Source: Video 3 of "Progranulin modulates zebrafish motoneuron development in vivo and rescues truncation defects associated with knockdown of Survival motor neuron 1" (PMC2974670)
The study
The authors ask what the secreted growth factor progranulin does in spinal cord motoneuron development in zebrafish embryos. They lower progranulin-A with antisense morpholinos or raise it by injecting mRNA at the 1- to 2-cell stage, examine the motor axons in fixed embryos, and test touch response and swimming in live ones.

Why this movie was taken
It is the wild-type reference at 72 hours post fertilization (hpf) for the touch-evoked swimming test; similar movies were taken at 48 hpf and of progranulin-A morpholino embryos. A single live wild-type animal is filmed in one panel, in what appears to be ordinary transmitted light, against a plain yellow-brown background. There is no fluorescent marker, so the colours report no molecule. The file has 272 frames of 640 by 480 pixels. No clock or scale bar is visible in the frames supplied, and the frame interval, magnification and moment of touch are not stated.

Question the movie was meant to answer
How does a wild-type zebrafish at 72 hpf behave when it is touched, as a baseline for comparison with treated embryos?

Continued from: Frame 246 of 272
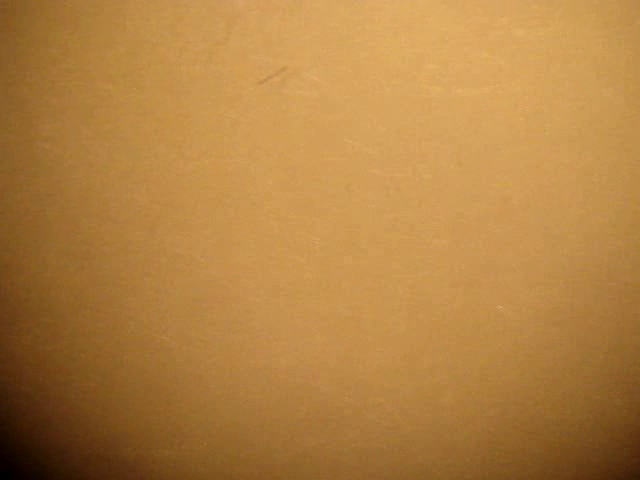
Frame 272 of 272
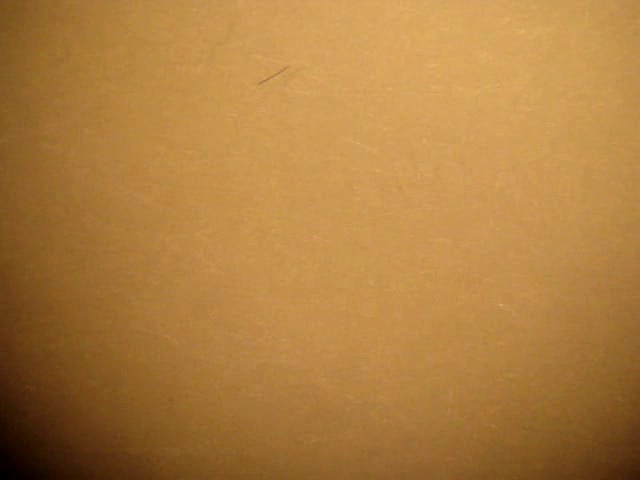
The larva stays out of view to the end, so its circuit gives no new readout: no body, shadow or eye smudge appears in any frame seen here, and the background mark keeps its place while only its sharpness changes. The animal has been gone for roughly the last quarter of the movie, which makes a brief flinch or a short loop back to its resting place unlikely.

As a baseline, this wild-type larva shows no visible swimming until touched, then leaves the field after tail contact. That outcome requires sensory endings, spinal circuits, motor axons, neuromuscular synapses and axial muscle to work together well enough for propulsion. A progranulin-A morphant that stayed put after similar contact would differ from this standard, but the behaviour alone would not place the fault in motor axons. One animal and one uncalibrated touch, with the bend and tail beats unrecorded, cannot define normal latency, speed or variability.

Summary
This movie tests the touch-to-swim circuit of a wild-type larva. In other work, skin sensory neurons (Rohon-Beard and, increasingly, dorsal root ganglion cells on trunk and tail) excite hindbrain and spinal neurons. Motoneurons then drive axial muscle into an initial bend and alternating tail beats. Here only posture and position report that chain.

The larva rested, straight and without a visible bout, from frame 1 through the approach of the tool. A shadow neared the tail by about frame 131, withdrew, and returned by 143 without visible swimming. Forceps came close by 174–181, when the tail end swayed about 1% of body length toward them, probably carried by water. They drew back, came beside the tail again by 197, drew back once more, and at 204 one prong appeared to meet the tail near its tip. Frames 205 and 206 only repeat that image. By 207, probably the next recorded image, the larva had left the field, most likely by active swimming, and it did not return through 272. No clock is visible and only about three frames in five carry a new image, so frame numbers cannot be converted to response times.

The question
The movie answers the question partly. A wild-type larva at 72 hpf, quiet beforehand, responds to tail contact with an escape large enough to carry it out of view. Frame 204 shows apparent contact, frame 207 shows the larva gone, and frames 210–272 show that it did not return. This implies working sensory, spinal, motor-axon, synaptic and muscle steps, though not that each is fully normal. The initial bend, tail beats, direction, latency, speed and distance went unrecorded. One larva and one uncalibrated touch cannot define the normal range, and the movie alone says nothing about progranulin-A. In the companion movie of 72 hpf progranulin-A morphants, one larva gripped or pushed at the tail bends and turns yet stays in the field, but that view also differs in stimulus and magnification.

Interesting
1. The larva showed no visible swimming when its tail swayed near the moving forceps (frames 174–181 and again before 203), yet was gone in the image after apparent contact. Escape may need skin pressure that gentle flow does not supply. Confidence is low to moderate, since force and flow are unknown, and the movie cannot tell a first light contact from a firmer push just after it. Calibrated filaments and water jets, high-speed video and sensory-neuron calcium imaging would test this.

2. No bout was visible over some 200 frames before touch. The locomotor network may depend mostly on sensory drive at this age; in other work sustained spontaneous swimming appears only at about 4 days (PMC4849578). The quiet is clear but may last only seconds if the movie plays near real time, so its cause is uncertain. Long recordings of many untouched larvae, with motor-nerve recordings, would test it.

3. The yolk region bulges to one side although both eyes show, so the resting larva may be partly rolled, perhaps leaning on the dish because its swim bladder is not inflated or its balance reflexes are immature. Confidence is low from one view. Side-view filming, scoring of swim bladders and tilt tests would help.

